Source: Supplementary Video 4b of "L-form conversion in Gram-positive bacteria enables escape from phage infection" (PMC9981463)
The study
The authors expose Gram-positive bacteria to bacteriophages, or to purified phage endolysins (enzymes that cut the peptidoglycan cell wall), in media of different osmotic strength, and follow single cells by microscopy.

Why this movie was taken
It is a close-up of rod-shaped, walled Listeria monocytogenes strain Rev2 treated with purified endolysin Ply006 (about 1 µM) under osmoprotective conditions (DM3 medium/agar, which contains succinate); a separate movie shows the same treatment in hypotonic medium. Cells were mixed with enzyme, mounted immediately on an agar pad and filmed at 30 °C with a 100x oil objective. The strain carries chromosomal eGFP, but the frames supplied are greyscale and appear to be phase contrast only, with cells darker than the background. Single panel; no separate marker for wall or membrane. The printed clock runs from 0.0 to 455.0 s over 351 frames, about 1.3 s apart. Scale bar 2 µm.

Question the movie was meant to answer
What happens to the shape and integrity of individual walled cells during endolysin exposure in osmoprotective medium, and when?

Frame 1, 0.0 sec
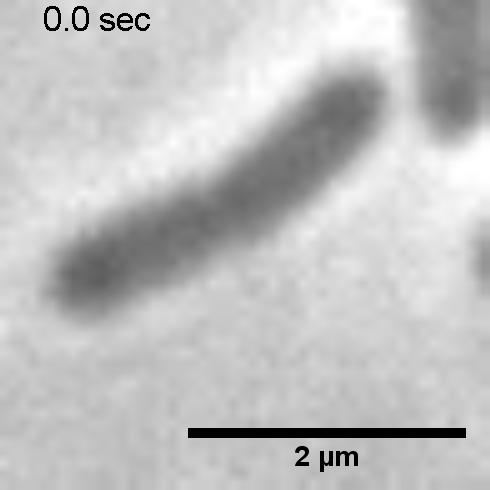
Each Listeria cell is a pressurised rod: a thick, cross-linked peptidoglycan wall, carrying teichoic acids, surrounds a single membrane and holds it against the outward turgor of the cytoplasm. The wall also imposes the rod shape, because a membrane alone would round up. In a phage infection, endolysin cuts this mesh from within to release progeny. Here purified Ply006 is supplied from outside, which is possible because Gram-positive bacteria have no outer membrane shielding the wall. DM3 with succinate should reduce the osmotic difference across the membrane, so the experiment asks whether a cell losing its wall bursts or survives as a wall-deficient form, and where the wall yields first.

At clock zero the central cell is still a walled rod, about 2.8 µm long and 0.6 µm wide, with rounded poles and no bulge. Its uniformly phase-dark body indicates that dense cytoplasm is retained, so the membrane is probably intact. The slight bend and shallow narrowing near mid-cell suggest a division site, though phase contrast cannot show a septum. The neighbouring cell, partly in view, also keeps a smooth, rounded pole. Clock zero is not the start of exposure: enzyme was added before mounting, and the wide-field recording of this same field shows the central cell already holding its rod shape for about 173 s. Cutting has therefore probably been under way for minutes without yet deforming these cells.

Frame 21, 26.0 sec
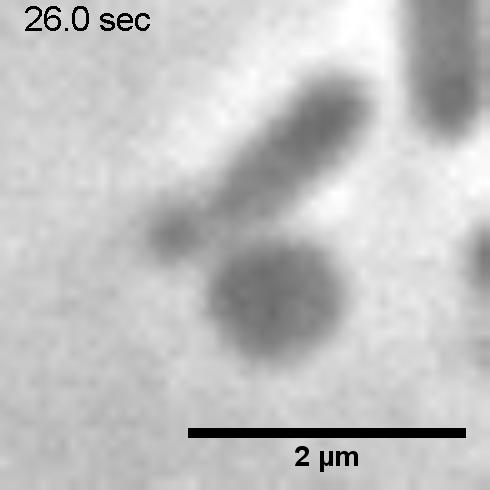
The wall has failed locally near mid-cell, and turgor is driving the protoplast out through the gap in two steps. A bleb about 0.5 µm across appears on one flank within a single frame, between 5.2 and 6.5 s, and holds near that size until about 17 s. It creeps to 0.65 µm by 22.1 s, then in the next 1.3 s jumps to about 0.87 µm as one half of the rod slides in and its far pole empties. Gradual flow followed by a jump suggests a narrow opening that suddenly widens, through further cutting by Ply006 or tearing under load.

Only a small dark remnant of that half remains near the breach. The escaped material rounds up and stays phase-dark, so a membrane probably encloses it without wall constraint, and succinate is limiting osmotic bursting.

The other half remains rod-shaped but paler near the breach. In the wide-field recording of this same cell, eGFP fills the bleb while both rod halves lose roughly a fifth to a third of theirs by 18 s, before either changes shape. Both halves therefore feed the bleb, so a completed septum between them is unlikely, and soluble protein probably flows out ahead of the bulk of the cell. The neighbouring cell is unchanged.

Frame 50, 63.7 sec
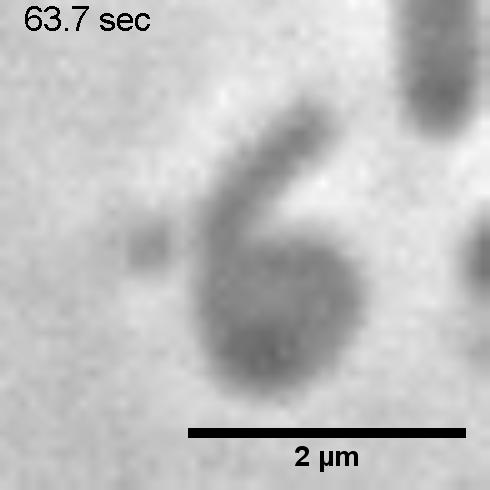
The second half of the rod drains into the wall-free sphere, slowly at first and then all at once. From 26 to 62.4 s the half-rod thins only from about 0.50 to 0.43 µm and draws its pole back by roughly 0.2 µm, while the sphere widens from about 0.9 to just over 1.0 µm. In the next 1.3 s, by 63.7 s, the rod narrows to about 0.3 µm, bends smoothly into the sphere, and the sphere reaches about 1.15 µm. The sphere's gain is roughly what the rod lost, so transfer could explain most of the growth, with some water entry possible. Any division site here was evidently open to cytoplasm. In the wide-field recording eGFP in this half-rod keeps falling over the same period, as expected if its soluble contents pass to the sphere.

A one-frame jump after half a minute of creep suggests that the wall around the neck finally gave way. Residual turgor could then push cytoplasm out, and membrane tension may help, since a narrow tube tends to empty into a larger sphere. Whether the thin tail is retracting protoplast or slackened wall is unclear. The sphere remains phase-dark, with no sign of bursting. The small remnant has paled and separated; it carries hardly any eGFP in the wide-field recording, so it is probably a shed fragment holding little cytoplasm.

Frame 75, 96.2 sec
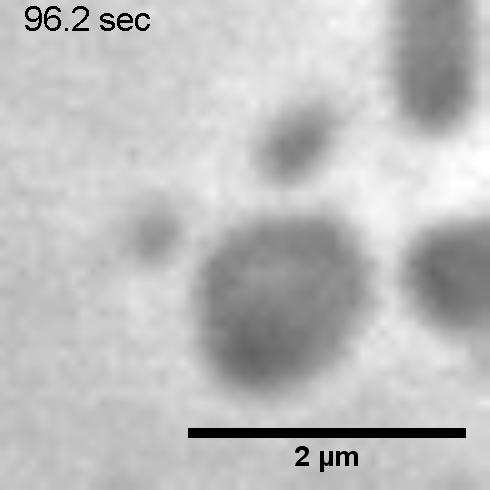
The protoplast has split in two: the thin tail parted from the sphere between 65.0 and 66.3 s, a single frame interval, before all its cytoplasm had drained. The near part of the tail was probably drawn into the sphere, while the far part remained at the old pole as a separate body. A thin membrane tube no longer braced by wall is prone to pinch and break, with no division machinery needed. Both products stay phase-dark, and in the wide-field recording the sphere's eGFP holds steady across the break while the tail body keeps a weak signal, so their membranes probably resealed with little leakage.

Relaxation is then slower. The sphere's flattened shoulder, where the tail had joined, rounds out by about 86 s, and its diameter reaches about 1.25 µm, a modest gain consistent with absorbed tail cytoplasm. The small body shortens from about 0.7 to 0.6 µm and plumps up, favouring membrane-bound cytoplasm over empty wall.

Between 93.6 and 94.9 s, a cell at the edge of view abruptly pushes out a rounded, phase-dark front, a second extrusion. The wide-field recording shows that this is the near unit of a two-unit rod and that the protoplast leaves through its free pole, just as the two units come apart, so the breach is not always at mid-cell. The other neighbour remains a rod, so failure times differ between cells.

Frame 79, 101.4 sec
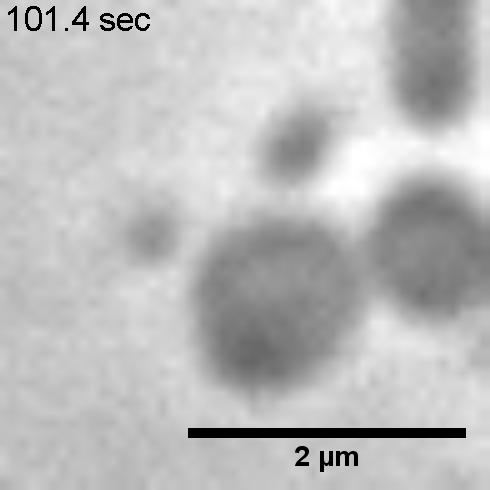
The second cell is now releasing its protoplast in jumps. From 96.2 to 98.8 s its rounded front creeps toward the first sphere, staying about 0.8 µm wide. By 100.1 s, a single frame later, it has spread sideways into a rounded body about 1.0 µm across, and it then changes little. A jump this fast suggests that a last mechanical restraint gave way, probably as the protoplast slipped free of the wall opening at the cell's pole, so that turgor and membrane tension could round it up. Slow uptake of water alone would be unlikely to act so abruptly. Beyond this view, the wide-field recording shows the emptied unit shrinking to a small, still eGFP-containing remnant behind the protoplast. Its partner unit remains a rod and keeps its eGFP, so in this pair a closed septum probably separated the two cytoplasms, unlike in the first cell.

The two wall-free bodies now almost touch, but their outlines remain distinct, so there is no evidence of membrane fusion. The first sphere stays near 1.25 µm and phase-dark, suggesting near osmotic balance. The nearby rod still holds its shape, again showing that cells fail at different times.

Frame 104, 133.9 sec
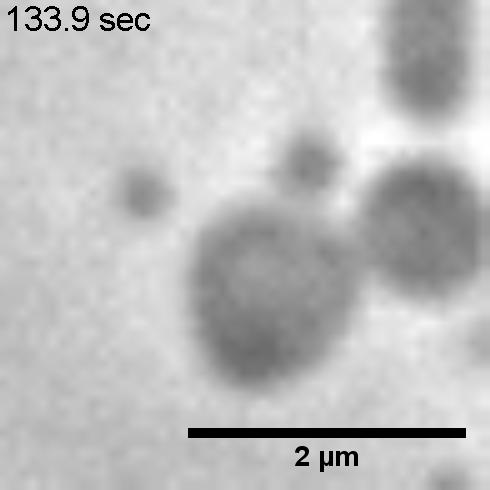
The wall-free bodies have settled into a slow phase, with no bursting and no further large extrusion. The small body left from the first cell's tail finishes rounding, going from a slightly elongated shape to one about 0.4 µm across by roughly 112 s, with little apparent volume loss. That fits a sealed membrane vesicle relaxing under tension once free of the wall, and its shift of about 0.1 µm toward the large body by 117 s suggests it is loosely held.

The other small body, the remnant off the first protoplast's flank, jumps about 0.3 µm along that flank between roughly 106 and 110 s and then stops. A free particle so small would wander much farther, so a tether or trapped wall probably released it from one anchorage to another.

The large body stays phase-dark at about 1.2 by 1.35 µm but remains tapered, with a denser patch at its narrow end. A free protoplast should round up, so residual wall or contact with the agar probably still restrains it; "sphere" is only approximate. Its outline enlarges by only a few per cent, so water influx appears nearly balanced in DM3. The second protoplast stays near 1 µm and beside the first, with no clear fusion. The nearby rod still keeps its shape.

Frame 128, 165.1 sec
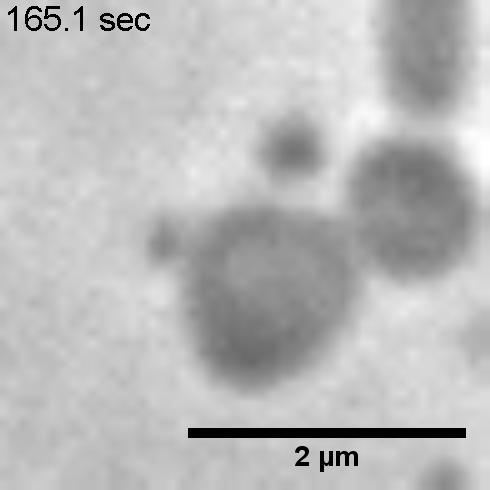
The wall-free bodies are now shifting, and their membranes stay separate even in contact. The small body lying off the first protoplast's flank moves about 0.4 µm towards it, reaching its edge by 154.7 s, then stays there without an obvious opening between them. It looks smaller and fainter, but defocus could explain that as well as lost contents. A free particle this small would wander micrometres in seconds, so it is probably trapped under the agar or held by residual wall or a membrane tether.

The other small body separates clearly from the large protoplast and moves a similar distance and direction (about 0.15–0.2 µm) to the second protoplast, suggesting local flow or pad settling. The second protoplast now shows a rounded far side, so its former neck has closed or withdrawn.

The second protoplast keeps its size, while the first broadens slightly, its projected area rising by about 8% as its contents pale a little. Slow water entry, flattening under the agar, or partly the attached small body could explain this. Both stay phase-dark, with no lysis. The first remains tapered, and the neighbouring rod is still rod-shaped.

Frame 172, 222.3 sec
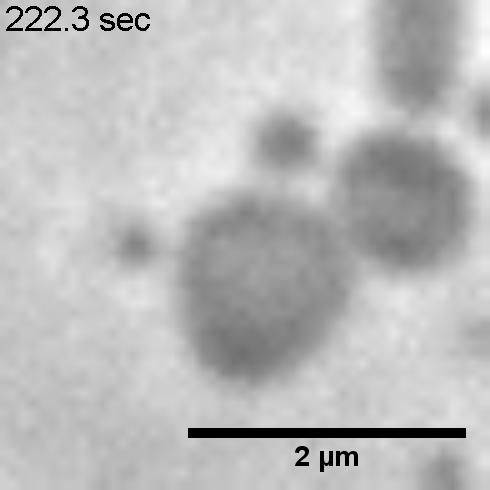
The first protoplast is relaxing from an angular body to a smoother ovoid with little growth, so its membrane is probably easing past a mechanical restraint more than swelling with water. Its flattened shoulders persist to about 184.6 s, then round off by 202.8 s, while its projected area rises only about 3%. The remaining narrow end suggests that residual wall or the agar still holds it there, and the dense patch at that end looks more diffuse, perhaps as cytoplasm redistributes or focus shifts.

The small body at its flank pulls away within a few seconds, at about 188–191 s, and then stays just clear. The contact was therefore reversible adhesion or simple apposition, not fusion. Loss of a shared wall remnant could explain both changes, but this is a guess.

The second protoplast remains round, near 1 µm and phase-dark. A small dark body jumps into view beside it at 206.7 s and then draws back slightly. The wide-field recording identifies it as the remnant the second cell left behind, and shows the second cell's surviving partner unit extruding its own protoplast from one end at the same moment, about 205 s. Sudden release of a link or local flow from that event probably moved the remnant. The neighbouring rod still keeps its shape, so its wall continues to bear load.

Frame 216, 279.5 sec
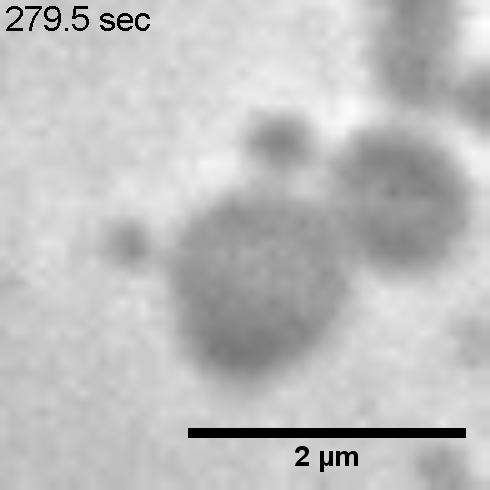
The wall-free bodies are holding a near-steady state: over almost a minute neither protoplast clearly swells, shrinks or lyses. The first stays near 1.25 by 1.45 µm and the second near 1 µm, both phase-dark, and in the wide-field recording both hold their eGFP relative to the neighbouring rod. An intact unwalled membrane can stretch only a few per cent before it ruptures, so this stability suggests that succinate in DM3 keeps net water entry small and that the membranes still hold their contents. The slight softening of all outlines by the end is probably defocus, not leakage, and it makes the outlines look a little larger.

The first protoplast keeps its narrow, denser end, so a persistent restraint or a thicker region there fits better than redistribution of cytoplasm. The two protoplasts still press together without visible fusion, and both small bodies remain separate and rounded. The body from the tail fits a sealed vesicle. The one at the flank carries so little eGFP in the wide-field recording that it may be mostly membrane or wall debris.

The second cell's remnant gradually extends farther into view, by more than the slight shared drift, so it is moving towards the second protoplast and the rod. The neighbouring rod still keeps its shape.

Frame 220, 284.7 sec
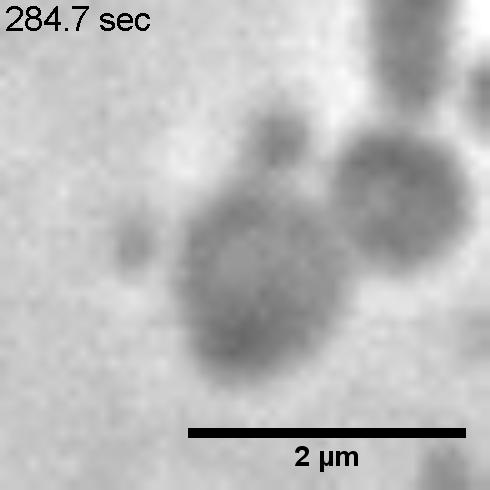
The wall-free bodies remain in their steady state over these five seconds, with no sign of swelling, lysis or fusion. All the larger bodies gain contrast together between 282.1 and 283.4 s, which is refocusing rather than cytoplasm becoming denser. It supports reading the earlier softening as defocus, not leakage: the second protoplast returns as a crisp, phase-dark sphere still near 1 µm across.

The first protoplast looks slightly slimmer and more ovoid, but this arrives with the focus change, so it is not good evidence of shape relaxation. Its denser narrow end persists, favouring a real difference in thickness or content there. Paler patches inside both protoplasts could be nucleoid or less dense cytoplasm, but may be optical.

The small body at its flank fades as the others sharpen, so it probably lies at a different height and need not be losing contents. The dark body beside the second protoplast does not advance further, and the neighbouring rod keeps its walled shape.

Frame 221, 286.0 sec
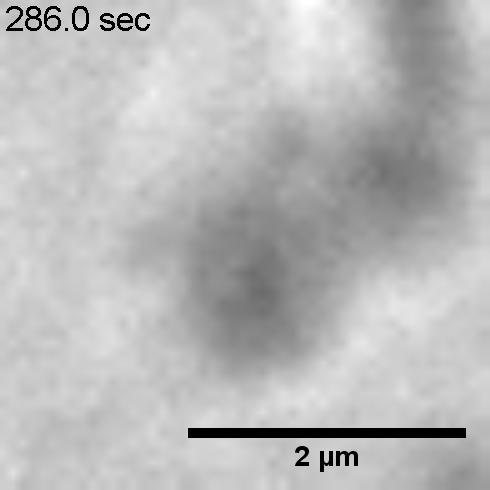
The system shows no identifiable biological change in this 1.3 s step. Both protoplasts, the small bodies and the still-walled rod blur together, so this is a focus jump, not simultaneous lysis. An intact rod would not lose its edge at the same instant as the wall-free bodies unless the cause were optical. Each protoplast still leaves a broad dark mass in its former place, so there is no sign of wholesale cytoplasmic loss, though a small leak could not be detected here.

The grey bridges now joining the two protoplasts, and the second protoplast to the rod, are where blurred outlines overlap, and are not evidence of membrane fusion. The dark body beside the second protoplast can no longer be made out, which need not mean it burst.

The first protoplast's darkest region now lies near its centre instead of at its narrow end. I leaned too firmly on that patch as a real difference in thickness or content; at least part of it may depend on focus.

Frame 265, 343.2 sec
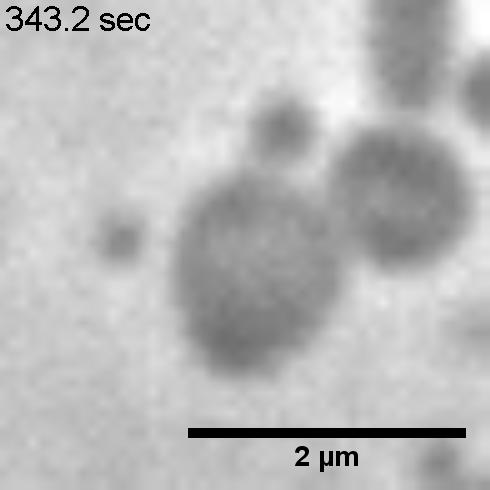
The protoplasts have kept their contents: focus returns at 287.3 s, one frame after the jump and steady after a brief softening, and both are phase-dark with distinct outlines, confirming that the blur hid no lysis. From about 295 to 343 s neither clearly grows or shrinks. The second stays round at about 1 µm and the first stays ovoid, about 1.2 by 1.5 µm. It measures slightly longer and narrower than before, but that was already so at 295 s, and focus may contribute. Several minutes without a wall therefore fit near osmotic balance in DM3, with no sign of leakage large enough to pale the cytoplasm.

The first protoplast's dense narrow end reappears with focus and persists, so its apparent shift toward the centre was blur. Trapped wall, greater thickness or unevenly packed cytoplasm could explain it.

Both small bodies also survive, and the second cell's remnant near the second protoplast reappears, so it had not burst. The protoplasts touch without visible fusion, and the neighbouring rod still keeps its shape and a clear gap from the second protoplast, ruling out the blurred bridge as a real connection.

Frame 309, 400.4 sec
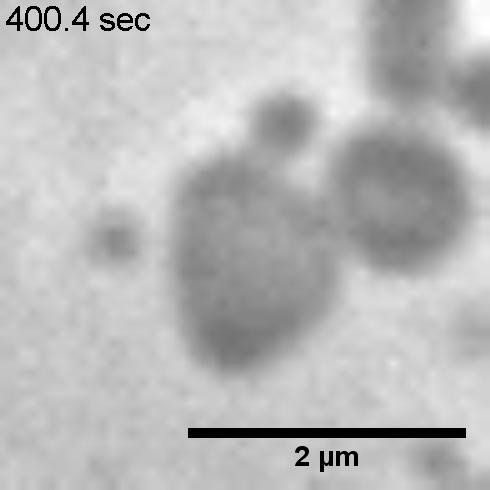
The first protoplast is changing shape again and enlarging slightly. Its end nearest the small vesicle pushes outward from about 363 s and forms a blunt shoulder by 381 s, then changes little. It lengthens from roughly 1.5 to 1.6 µm at a similar width, while the flank between that vesicle and the second protoplast flattens into a shallow dent. This departs from the smooth relaxation toward an ovoid described earlier. A tense, free membrane would resist such corners, so this one probably has low tension and some slack, with remaining wall, the agar or its neighbours setting its outline. Slack would also leave some reserve against rupture. New membrane growth is unlikely to explain a shift this quick.

Both protoplasts gain about 5% in projected area over this minute, whereas the walled rod keeps its width, so blur alone does not explain it; slow water entry or flattening under the pad could. The nearby vesicle moves less than 0.1 µm away, perhaps pushed by the shoulder. The second protoplast stays round, just over 1 µm, showing that the deformation is local, and both protoplasts remain phase-dark, without lysis or visible fusion. The second cell's remnant now reaches close to the neighbouring rod, which still keeps its shape.

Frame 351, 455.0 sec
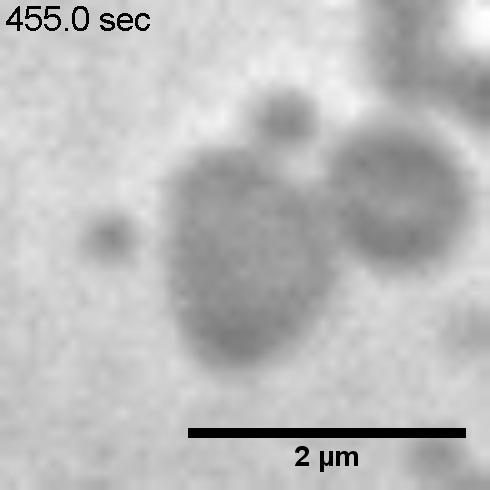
The wall-free bodies end the movie intact: neither protoplast has lysed or visibly fused with the other by 455 s, more than seven minutes after the first extrusion began. Both are still enlarging slowly, by about 10% in projected area since refocusing at about 300 s. The second is now about 1.05 µm across and still round, and the first about 1.25 by 1.65 µm, while the walled rod's width is unchanged. Slow water entry or flattening under the pad could explain this; leakage does not, since both keep their eGFP in the wide-field recording. The first protoplast's narrow end becomes blunter and its dense patch less distinct by the last frame, perhaps as its outline eases against whatever holds it, though slight defocus could contribute. The blunt shoulder and shallow dent persist, fitting a slack, confined membrane. Both small bodies remain separate.

The second cell's remnant now abuts the neighbouring rod near its pole, with a grey join between them and a less defined rod end. The wide-field recording shows the rod itself unbroken, so simple contact explains this better than early yielding of its wall. Overall, Ply006 removes mechanical support abruptly, while osmoprotection probably lets the released membrane survive; regrowth is not shown.

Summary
In a walled Listeria cell, peptidoglycan holds the membrane against turgor and imposes the rod shape. Externally added Ply006 cuts that mesh, and the protoplast escapes wherever the wall first yields. The central rod is undeformed at 0 s, already about 173 s into the wide-field recording of the same field. A bleb appears near mid-cell at 6.5 s and both halves feed it: they lose eGFP before they change shape. Collapse then comes in single-frame steps: one half empties between 22.1 and 23.4 s, the other drains between 62.4 and 63.7 s, and the remaining tail breaks between 65.0 and 66.3 s, leaving a small body that rounds by about 112 s. A second cell extrudes from its pole from 94.9 s. Its partner, out of view, follows at about 205 s. Both visible protoplasts stay phase-dark and separate to 455 s. They are not static: the first grows from roughly 1.2 by 1.4 µm to 1.25 by 1.65 µm and pales somewhat. Blurring at 286 s is optical. The neighbouring rod stays a rod, touched near its pole by the second cell's remnant at the end.

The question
The movie answers clearly for the central cell and partly in general. That cell begins to lose its rod shape at 6.5 s, by local extrusion and not whole-cell swelling, and is mostly a rounded, wall-deficient body by 66.3 s. It does not lyse by 455 s; the frames at 96.2, 222.3 and 455.0 s show retained phase-dark contents, and in the wide-field recording its eGFP holds steady against the walled neighbour. The neighbouring rod shows that timing varies. The wide view also contains a rod that loses its eGFP and contrast without rounding up, so osmoprotection does not save every cell. In the hypotonic movie, rounded cells keep disappearing until no fluorescent cell remains by 536 s, whereas 16–20 fluorescent objects persist to 629 s here. That supports osmoprotection as the cause, although exposure times were not matched. Complete wall removal and viability cannot be judged.

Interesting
First, the breach site is not fixed. The central cell opens near mid-cell beside a slight narrowing, but the second cell opens at its free pole and its partner also at an end. Recently remodelled wall may be weak at both places, which is a guess from three cells. Labelling new wall with a fluorescent D-amino acid and mapping many breaches would test it. In other Gram-positive bacteria, lysozyme likewise lets a protoplast escape its wall (PMC5847170).

Second, soluble eGFP passes into the bleb while the rod halves stay phase-dark, so protein probably flows through the breach ahead of denser material such as the nucleoid. I am fairly confident of the eGFP shift, less so of the cause. A DNA stain and a ribosome marker beside eGFP would show what stays behind. The tail body keeps weak eGFP, so it probably resealed. In established Listeria L-forms, vesicles linked by membrane tubes exchange cytoplasm and represent potential progeny (PMC5123018); whether this one could grow is unknown.

Third, the first protoplast's projected area rises by about 30% after 70 s, and the second's by about 10% after 300 s, while the walled rod keeps its width. Flattening of a slack membrane under agar, or slow water entry, could explain this. Confidence in the size is moderate because focus varies. Three-dimensional membrane imaging in microfluidic chambers, with graded succinate, would separate the two.

